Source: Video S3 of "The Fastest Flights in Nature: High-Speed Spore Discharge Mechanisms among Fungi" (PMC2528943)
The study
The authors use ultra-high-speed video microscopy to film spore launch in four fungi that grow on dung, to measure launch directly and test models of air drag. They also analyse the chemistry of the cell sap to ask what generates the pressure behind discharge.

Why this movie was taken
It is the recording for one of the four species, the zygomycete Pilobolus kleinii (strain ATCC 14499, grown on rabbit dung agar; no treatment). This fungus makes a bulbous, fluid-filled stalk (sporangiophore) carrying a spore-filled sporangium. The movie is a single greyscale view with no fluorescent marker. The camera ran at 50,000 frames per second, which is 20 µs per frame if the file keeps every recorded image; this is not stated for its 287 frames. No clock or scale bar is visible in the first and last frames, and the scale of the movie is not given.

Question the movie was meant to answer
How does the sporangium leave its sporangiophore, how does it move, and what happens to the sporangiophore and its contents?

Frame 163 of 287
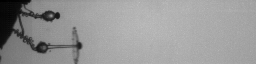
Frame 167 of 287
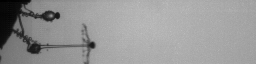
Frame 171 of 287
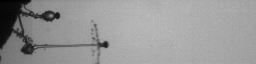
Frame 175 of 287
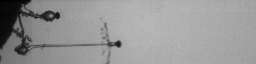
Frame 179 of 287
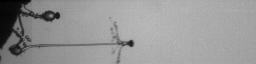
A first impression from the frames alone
The column's slower droplets trace back to one point and one moment: the vesicle mouth at firing. By-eye positions on the sheets show that the slower free droplets between frames 221 and 287 move faster the further they are from the cell, in nearly straight proportion. Running each one back at constant speed brings them together close to the original vesicle mouth at about frame 157, the frame when the sporangium first moves. The backward-drifting droplets fit the same origin, and so roughly does the recoiling vesicle. This is what a short impulse followed by free stretching would give; sap pumped out steadily over many frames would not converge this way. It suggests that nearly all the sap in the column got its final speed within the first few frames. The later column would then be a passively stretched liquid bridge, not a working jet. The notes had left later outflow open.

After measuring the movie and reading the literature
Slow sap drops trace back to firing
In one filmed shot of a dung fungus, the seven slow sap drops that could be tracked trace back to the firing moment near the cell's mouth, but this does not prove a one-off push, because the sap thread was apparently still being fed for about seven frames while the spent cell recoiled.

Three tests this claim needs could not be run: a second Pilobolus discharge, a clean vesicle volume, and a simulation with surface tension. Everything below concerns one shot.

When Pilobolus fires, the sporangium leaves, the emptied cell recoils, and a thread of sap spans the gap before beading. The first reader saw slow drops tracing back to the mouth at firing and inferred that nearly all sap got its speed in the first few frames.

The pattern is there for 7 of 13 fitted drops. The slow and backward ones run back to frame 156.8 +/- 1.5 and 54.9 +/- 0.9 px, and no single drop drives this. Launch begins at frame 157-158. Of six faster drops beyond the first gap, five run back to 29-40 px and one to 52. Their lines cross that of a slower neighbour. Elements of one thread cannot cross, so some speeds changed later; capillary pull is a plausible but untested cause. Before breakup the thread's velocity is nearly linear in position and runs back to frames 157-160 and 50-52 px. Free stretching is well supported.

The inference to an impulse is weaker. The mouth recoils at about 2 px per frame. In a force-free simulation with that measured path, outflow declining over 1 to 20 frames still gives slow-drop convergence at frames 156-158. Steady outflow of eight or more frames does not, so the reader is right about a long steady jet. The focus position is more informative: about 59 px for one frame, about 55 for four to six. But no single outflow shape fits both drops and thread, the mouth is known to 1-2 px, and some later fits give 56-58 px.

A second sign favours continued supply. From frame 160 to 164 the thread lengthens about threefold while its width falls to 0.84-0.94 of the start, depending on the measure; a fixed volume would fall to 0.65. Integrated darkness falls 18-28%. Widths are only about 3 px. Thinning sets in at frames 166-170. The sporangium has most of its speed by frame 160, with a slight gain to about 165. I infer feeding until about frame 164 or slightly later, then passive stretching. A late weak leak is not excluded, as vesicle size is contaminated.

The paper's text, Figs 1 and 2 and Table 1 report no drop tracks or outflow duration; its other movies cannot test this. The nearest review calls the jet impulsive without analysing the thread. The physics is ordinary; the application is a new case, of modest interest.

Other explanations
1. Impulse of at most about 3 frames (first reader). FOR: t0 = f156.8; f204-208 fields give x0 56-58; sporangium reaches most of its speed by f160. AGAINST: drop focus 54.9 +/- 0.9 and intact-thread focus 50-52 lie behind the mouth at about 59; the thread gains volume in f160-164. About 20%.
2. Steady, plateau-like outflow for 8 or more frames. FOR: intact-thread t0 up to f160.2 and x0 about 50 allow about 8. AGAINST: slow-drop t0 would be f161 or later, outside 95%; so the first reader was right that a long STEADY jet would not converge this way, but not that a declining one would not. About 10%.
3. Long weak tail or late trickle. Not excluded: exponential outflow of nominal 20 frames fits x0, and vesicle volume is too contaminated. May coexist with the best explanation.
4. Capillary forces at breakup reshape the speeds. FOR: crossing back-lines, wandering f196-200 fit, estimated retraction 0.5-1.0 px/frame (assumed water). AGAINST as sole cause: the intact thread already has a similar t0. About 40% that it shifts the fit measurably, 5% that it creates the focus.
5. Selection: restricting to slow drops (7 of 13) makes the focus look sharp. True in part.

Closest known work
Nearest: PMC10942486 (passages opened), review of fluid ejections, describes an impulsive Pilobolus jet with ejection in 0.01-0.03 ms. Same: brief pressure-driven jet. Left as new: droplet back-projection, and evidence from one shot that the thread is still fed after most of the launch push.
PMC2528943 (opened, source): same movie, no drop kinematics.
PMC4959704 (passages opened): same 0.01-0.03 ms launch value for P. kleinii; no sap thread.
PMC11648854 (passages opened): squirting cucumber, decaying jet speed U(t); other organism, no back-projection.
Not opened, from general knowledge: free inertial stretching gives speed proportional to distance over time. Ten searches in open literature only.

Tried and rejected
Kymograph band missed the thread, redone in a check. Nearest-neighbour tracker merged drops; unconstrained Hough search gave spurious lines; replaced by peak-pair line fitting. Vesicle volume tried three ways: strictest threshold 1133 at f158, about 1000 at f162-163, 950 at f172; the middle threshold 1252 at f159, 1176 at f163, about 1060-1100 at f178-184, which could mean later loss or contamination; unresolved. Summed thread volume contaminated by crown and bent stalk, unused. Thread velocities before about f186 locked to static background, unused. My first draft said convergence time never depends on outflow duration; that holds for declining outflow only and is corrected here.

